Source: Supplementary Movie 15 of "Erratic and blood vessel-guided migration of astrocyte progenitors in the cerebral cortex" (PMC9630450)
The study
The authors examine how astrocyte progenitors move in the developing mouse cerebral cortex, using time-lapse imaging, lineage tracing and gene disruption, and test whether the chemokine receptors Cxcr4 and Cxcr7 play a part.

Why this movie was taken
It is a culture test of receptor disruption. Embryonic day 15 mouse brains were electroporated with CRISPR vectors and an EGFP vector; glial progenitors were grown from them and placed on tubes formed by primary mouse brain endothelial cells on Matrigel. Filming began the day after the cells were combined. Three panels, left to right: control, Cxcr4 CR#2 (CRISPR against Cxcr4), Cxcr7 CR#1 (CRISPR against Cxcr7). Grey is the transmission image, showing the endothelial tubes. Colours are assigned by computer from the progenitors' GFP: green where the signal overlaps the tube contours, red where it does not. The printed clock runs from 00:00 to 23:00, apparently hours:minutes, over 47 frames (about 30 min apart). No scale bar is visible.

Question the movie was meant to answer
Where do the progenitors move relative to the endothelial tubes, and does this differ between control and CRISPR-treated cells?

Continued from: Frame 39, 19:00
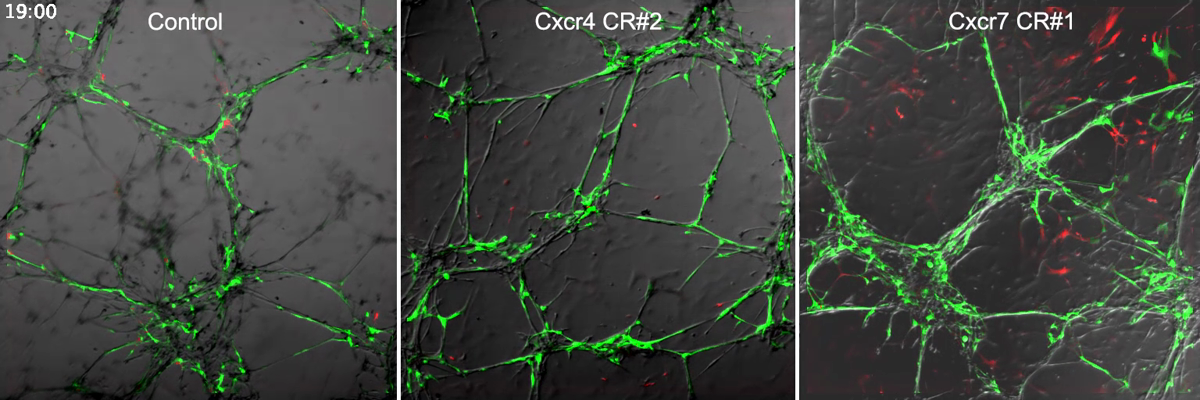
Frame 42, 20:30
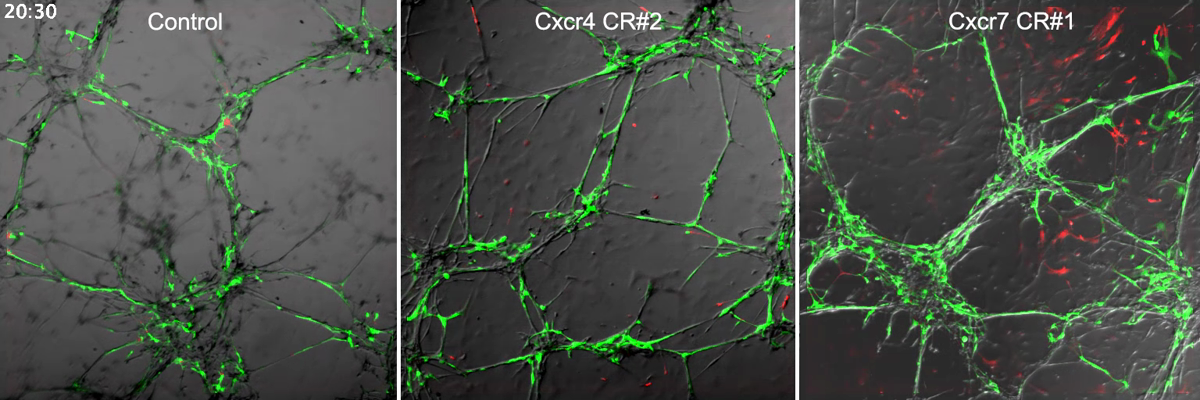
The Cxcr7-targeted spindle in the gap pauses, while most progenitors keep their hold on the endothelial cords. It swings its long axis and shifts only slightly by 20:00, then stays put, probably remaking adhesions at its ends. Since 14:00 it has nevertheless covered roughly two of its own lengths, so this is a stop at the end of a slow migration through the space between the lower right and far right cords.

The small cell near the upper right cord keeps its tapered process but does not advance. Its switch to on-tube at 20:30 is not recruitment, and the bright gap cell likewise flips twice without travelling. Below the lower right cord, branched cells and thin processes form a loop reaching toward the cord; it changes score within half an hour while holding its layout, which suggests lasting contacts.

In the Cxcr4-targeted culture, the star-shaped cell that joined the thin strand now shows its body on the strand's far side, so it has probably crossed it instead of settling along it. The upper left strand again turns off-tube with no visible departure. Control junction cells become more fully on-tube in place. Contact with endothelium can therefore be temporary.

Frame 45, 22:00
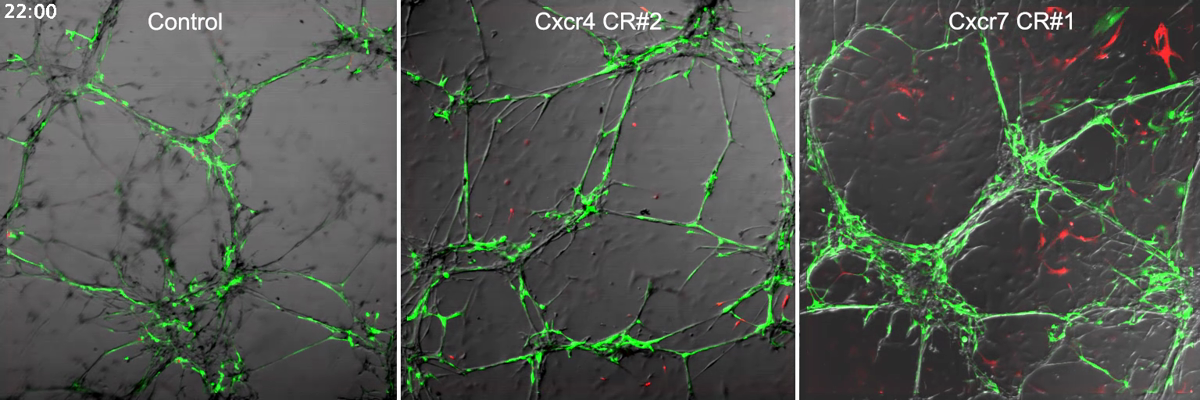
A second Cxcr7-targeted spindle emerges into the gap. At 21:30 it appears beside the GFP-positive patch near the tip of the cell reaching from the central node, the same site from which the first spindle moved away, and it persists to 22:00. It may be a cell leaving that on-tube cluster along the same route, although brightening of a dim cell cannot be excluded. The first spindle stays in place nearby.

In the Cxcr4-targeted culture, the body of the star-shaped cell now lies just beyond the thin strand it crossed, sometimes joined to it and sometimes scored apart, so its hold on the endothelium looks loose. The spindle beneath the lower cord loses its off-tube tail score while its body stays put, and the uppermost left strand loses its off-tube score by 22:00. The lower isolated cell still lines up with its fine thread.

Other changes are rescoring. Several Cxcr7-targeted cells beside the upper right cord change from off- to on-tube by 22:00 but keep roughly their positions, while the bright cell farther out goes the other way without moving. Control junction cells flicker in place too. Small departures thus continue, though none identifies the receptor as the cause.

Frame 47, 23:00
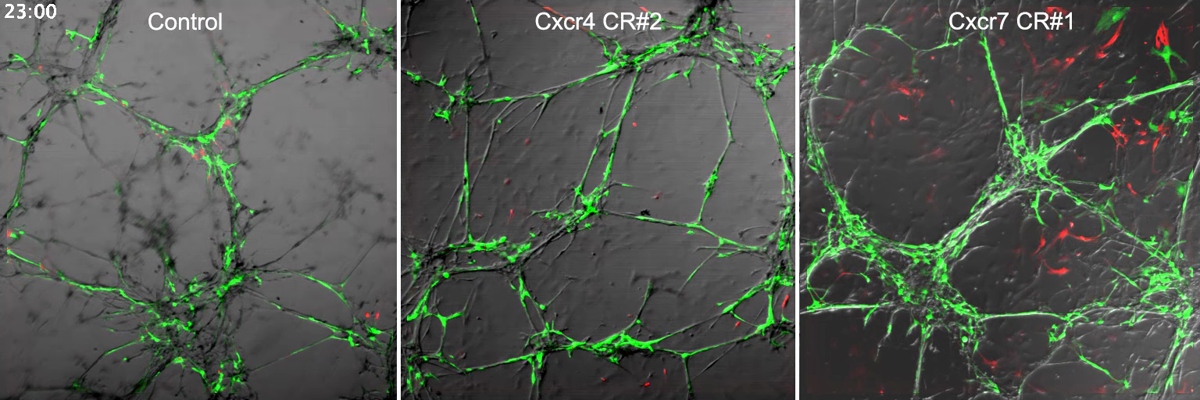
Most progenitors end the film on the endothelial network, with little further movement in this last hour. In the Cxcr7-targeted culture, the cells beside the upper right cord that became on-tube by 22:00 are mostly off-tube again by 23:00 without moving away, confirming that the earlier switch was not late recruitment. The two spindles that entered the gap stay there, and the bright gap cell's tail becomes on-tube while its body remains in place. In the Cxcr4-targeted culture, the star-shaped cell remains just beyond the strand it crossed. Control junction cells gain off-tube scoring in place.

Across 23 hours, adhesion to tubes has been the rule, with slow migration as the exception in every culture: a control cell moved along a cord, Cxcr4-targeted cells both joined and left, and Cxcr7-targeted cells moved along a strand and out into gaps. The Cxcr7-targeted off-tube share rose from about 4% to about 11% of scored GFP area, while control and Cxcr4-targeted shares stayed low. That fits weaker endothelial association without Cxcr7, and it grew during filming. Brightening and spreading of gap cells also contributed, and one field each cannot separate receptor loss from network or plating differences.

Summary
Brain endothelial cells form a network of cords and nodes on Matrigel, and glial progenitors use it as an adhesive scaffold. After about a day together, most progenitors already lay along it in all three cultures at 00:00. The network largely kept its layout for 23 hours and most score changes happened in place, but a few cells migrated slowly in every culture. A control cell advanced by about its own length along a cord. One Cxcr4-targeted cell crept along a strand to the arching cord (01:00–05:30), one left a branch point (by 06:00), and one joined a thin strand (about 12:00) and later crossed it.

Cxcr7-targeted cells were the most active off the tubes. One glided along an endothelial strand (about 05:00–11:00), one climbed into the gap from beside the upper right cord (07:00–12:00), and another separated from a patch below it and crawled away (13:30–20:00). Off-tube signal rose from about 4% of scored GFP area at first to about 10–12% for much of the time after 15:00, while it stayed within 0.4–5.5% in control and about 2% or less in the Cxcr4 culture. Brightening, spreading or division of gap cells could explain part of this rise. Known biology suggests endothelial Cxcl12 could hold progenitors through Cxcr4 and Cxcr7, but integrins and cadherins may hold them too.

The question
The movie answers partly. Where cells sit is fairly clear: control and Cxcr4-targeted progenitors stay mostly on endothelial tubes, whereas the Cxcr7-targeted culture has more cells off them, and this difference widens during filming, chiefly after about 12:00. That fits weaker endothelial association without Cxcr7. Where cells move is clear for only a few. Movement along tubes, and toward or away from them, occurs without a simple split by genotype, although cells entering gaps are easiest to find in the Cxcr7-targeted culture. The computed score often flips while cells stay put, so it cannot be read as a track. With one field per condition, unknown editing in each cell and different networks, the movie alone cannot establish a receptor effect.

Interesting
First, Cxcr7-targeted gap cells become broad and branched, while Cxcr4-targeted ones mostly stay small and compact. Cxcr7 loss may favour spreading on matrix, or gap cells may differ in health or lineage. I am fairly sure of the shapes, unsure of the cause. Test with lineage and death markers, Cxcr7 rescue and Matrigel alone.

Second, the Cxcr7-targeted gaps look textured, as if covered by flat unlabelled cells, whereas much of the Cxcr4-targeted gap area looks smoother. Off-tube progenitors might be resting on cells rather than bare matrix. Confidence is moderate, since optics could contribute. Test by staining endothelial and glial markers and imaging in depth.

Third, a Cxcr7-targeted cell at the end of the upper right cord seems to lay a process along a strand and then shift its body down it over about six hours, like somal translocation. If so, cells targeted for Cxcr7 can still use endothelium as a track, and the receptor may matter more for staying on it than for moving along it. Confidence is moderate in the movement and low in its meaning, because this cell may be unedited. Test with nuclear labelling, faster imaging and an edit reporter in each tracked cell.

